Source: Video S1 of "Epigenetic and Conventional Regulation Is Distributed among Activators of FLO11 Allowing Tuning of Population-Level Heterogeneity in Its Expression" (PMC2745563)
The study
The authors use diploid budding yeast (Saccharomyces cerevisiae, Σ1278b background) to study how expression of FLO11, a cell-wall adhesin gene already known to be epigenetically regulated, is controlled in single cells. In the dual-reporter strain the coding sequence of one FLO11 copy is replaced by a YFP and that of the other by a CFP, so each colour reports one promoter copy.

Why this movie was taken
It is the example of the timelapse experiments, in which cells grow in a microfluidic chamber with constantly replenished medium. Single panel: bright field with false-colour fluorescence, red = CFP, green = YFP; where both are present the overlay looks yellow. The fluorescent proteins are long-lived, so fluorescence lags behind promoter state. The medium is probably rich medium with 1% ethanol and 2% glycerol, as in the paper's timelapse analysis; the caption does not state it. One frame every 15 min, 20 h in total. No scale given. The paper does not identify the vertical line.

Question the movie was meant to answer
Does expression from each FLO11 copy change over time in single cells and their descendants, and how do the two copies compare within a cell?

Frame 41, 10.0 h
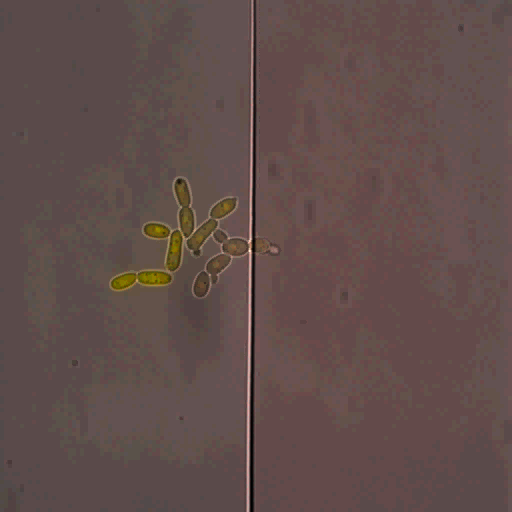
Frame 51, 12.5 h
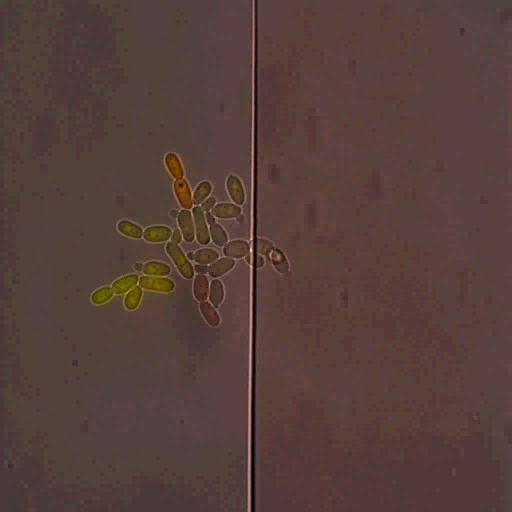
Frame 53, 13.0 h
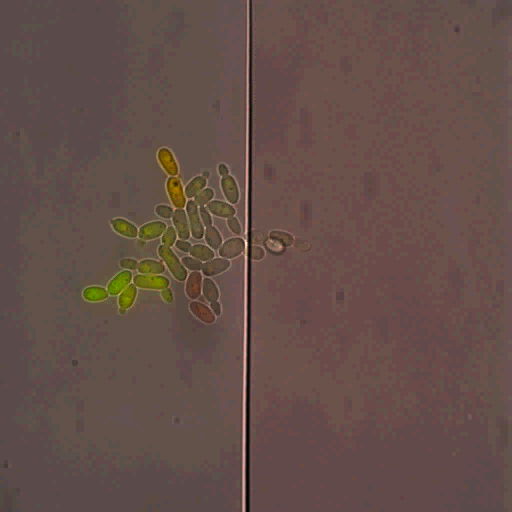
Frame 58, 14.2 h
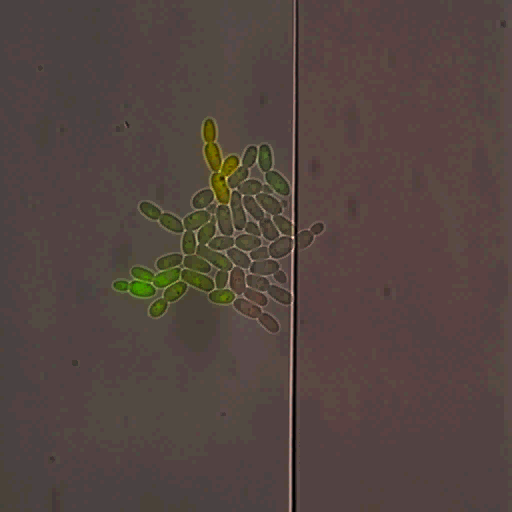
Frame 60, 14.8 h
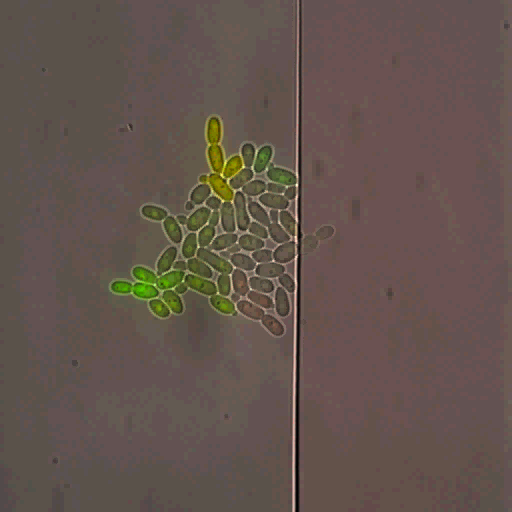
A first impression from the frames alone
Loss looks joint across the two copies while gain looks copy by copy. Seen: CFP and YFP fall together in the daughter and her younger offspring between about 8 and 10 h, whereas later gains start with CFP alone (10.8 h, 12.0 h) or YFP alone (13.8 h). Inference: loss may follow a shared trans change, such as lower activator levels after transfer to replenished medium, with gain limited by a local chromatin step. Alternatively, dilution smears two separate shutoffs into an apparently joint one. The founder, whose YFP fell first, is a counterexample.

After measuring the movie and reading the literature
Paired gene shutoff in some cells only
In one of six followed yeast cells the two copies of an adhesin gene clearly fade together, in two one copy goes first, and three are unclear, so a rule of paired loss is not shown and independent switching remains the likelier account.

First, what is missing. The claim needs raw two-channel traces of many double-ON cells, with the two switch times compared. The movie is one clipped overlay of one colony, so that test cannot be run, and any cause is untested.

Each yeast cell here carries two FLO11 promoter copies, one making CFP and one YFP. The first reader proposed that copies are lost together and regained singly. A joint fade is seen clearly in 1 of 6 fading cells: D, with her buds D2 and D3 counted as the same event. Both colours fall about threefold while the ratio stays flat (slope -0.006 +/- 0.013 per h; final 1.04-1.06). In 2 of 6 one copy goes first: the founder loses YFP, and D1-1-1 loses CFP (ratio 1.04 to 1.82). Three are unresolved. D1-2 looks mostly joint until 12.75 h, which counts against my reading; D1-1 is clipped and D1 erratic. All 3 gains examined begin with one copy, but they were chosen, not a census.

The worry that dilution merges distant shutoffs is largely answered. Growth dilutes both proteins equally, so an earlier stop leaves a lasting offset. The founder keeps a ratio of 0.74, implying about 1.1-1.6 h between her copies. D's gap is probably below half an hour, assuming similar bleaching and a near-linear display. When she shut off is unknown: bright cells have blue clipped to zero, and she was leaving that ceiling by 6.75 h.

Independent switching remains the likelier account, about 65%. Published loss rates are two to three times gain rates, so independent losses look more coincident. With D budding every 2.25 h, a second loss follows within half an hour in 15-18% of cases, and at least one such event among five has probability 0.61. Two or more have only 0.14-0.20, so a second secure case would matter. A chamber-wide medium change is unlikely, since D1-1 stays bright while D fades.

The paper reports independent switching and says transitions are visible in this video. Its scheme has no direct double loss. Fig 3D fits independence in snapshots, while Fig S4 has a diagonal of cells dim in both colours that I did not quantify. No figure compares the two switch times within a cell. In yeast, correlated states are known at HM regions (PMC3699475). What is left is whether FLO11 losses coincide more than chance; I give a shared shutoff about 20%.

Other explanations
A. Cell-specific shared (trans) change shutting both copies: about 20%. For: constant ratio in D; D1-2 near-equal until 12.75 h; diagonal in Fig S4. Against: M and D1-1-1; Fig 3D fits 2p(1-p). No activator was measured; cause untested.
B. Dilution smears two separate shutoffs (first reader's alternative): about 5%. Against: dilution divides both proteins equally, so an earlier stop leaves a lasting offset; M shows this (implied lag about 1.1-1.6 h). In D the implied lag is -0.2 to +0.33 h; a background error of 3 grey levels moves late ratios to 0.95-1.15, about 0.4 h. Long lags are excluded, lags up to about 0.5 h are not. Assumes similar bleaching, maturation and a near-linear display, none tested.
C. Chamber-wide medium change: about 3%. Against: D1-1 stays bright to frame 44 while D fades; the paper says the cells were pre-grown in identical conditions.
D. Display artefact alone: about 7%. Clipping hides timing and makes cells fall abruptly on leaving the ceiling; D's ratio persists in unclipped frames, but a compressive display would pull ratios towards 1.
Growth check: M2 subtree summed colour at frames 33, 38, 43 is flat (CFP 17.4k, 18.5k, 18.4k; YFP 14.9k, 15.2k, 15.5k), as dilution predicts. D family 64k, 66k, 74k and 69k, 73k, 72k; D1 family rises 96k to 159k and 111k to 169k. D and D1 sums are partly clipped, and the D polygon includes D2-1, so it does not prove zero synthesis in D.

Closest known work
Nearest: PMC2745563 (source, opened): same movie; independent switching, faster loss than gain. Left over: whether the two losses coincide in time within a cell more than independence predicts.
PMC3699475 (Mano 2013, opened): reporters at HMR, HML and telomere in single yeast lineages; HM-region states correlated (p down to 1e-16), telomere independent. Same question of shared versus separate silencing; differs in loci (SIR-silenced, same chromosome) and tests joint state, not loss against gain timing.
PMC6245732 (Bcl11b, opened by keyword): two tagged copies in mouse T-cell progenitors turn ON independently, with a separate trans step; no loss.
PMC11827858, PMC6757361 (FLO11 variegation; abstracts only): no two-copy timing seen there.

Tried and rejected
Timing D's shutoff from brightness: not possible, blue is clipped. Steep halving as cells leave the ceiling as protein loss: rejected, more likely display compression, since the M2 subtree total is conserved. Counting D, D2 and D3 as three events: rejected, one descent and one ratio. D1 as a clean second joint loss: not secure, trace erratic. D1-2 as separate: kept as unresolved. Left-tip green flare as a pure YFP gain: rejected, the cell was already yellow and CFP falls. Haze and frame gain changes as cause of the constant ratio: unlikely with local background and many frames. Searches for FLO11 noncoding-RNA single-cell work did not return the paper sought.

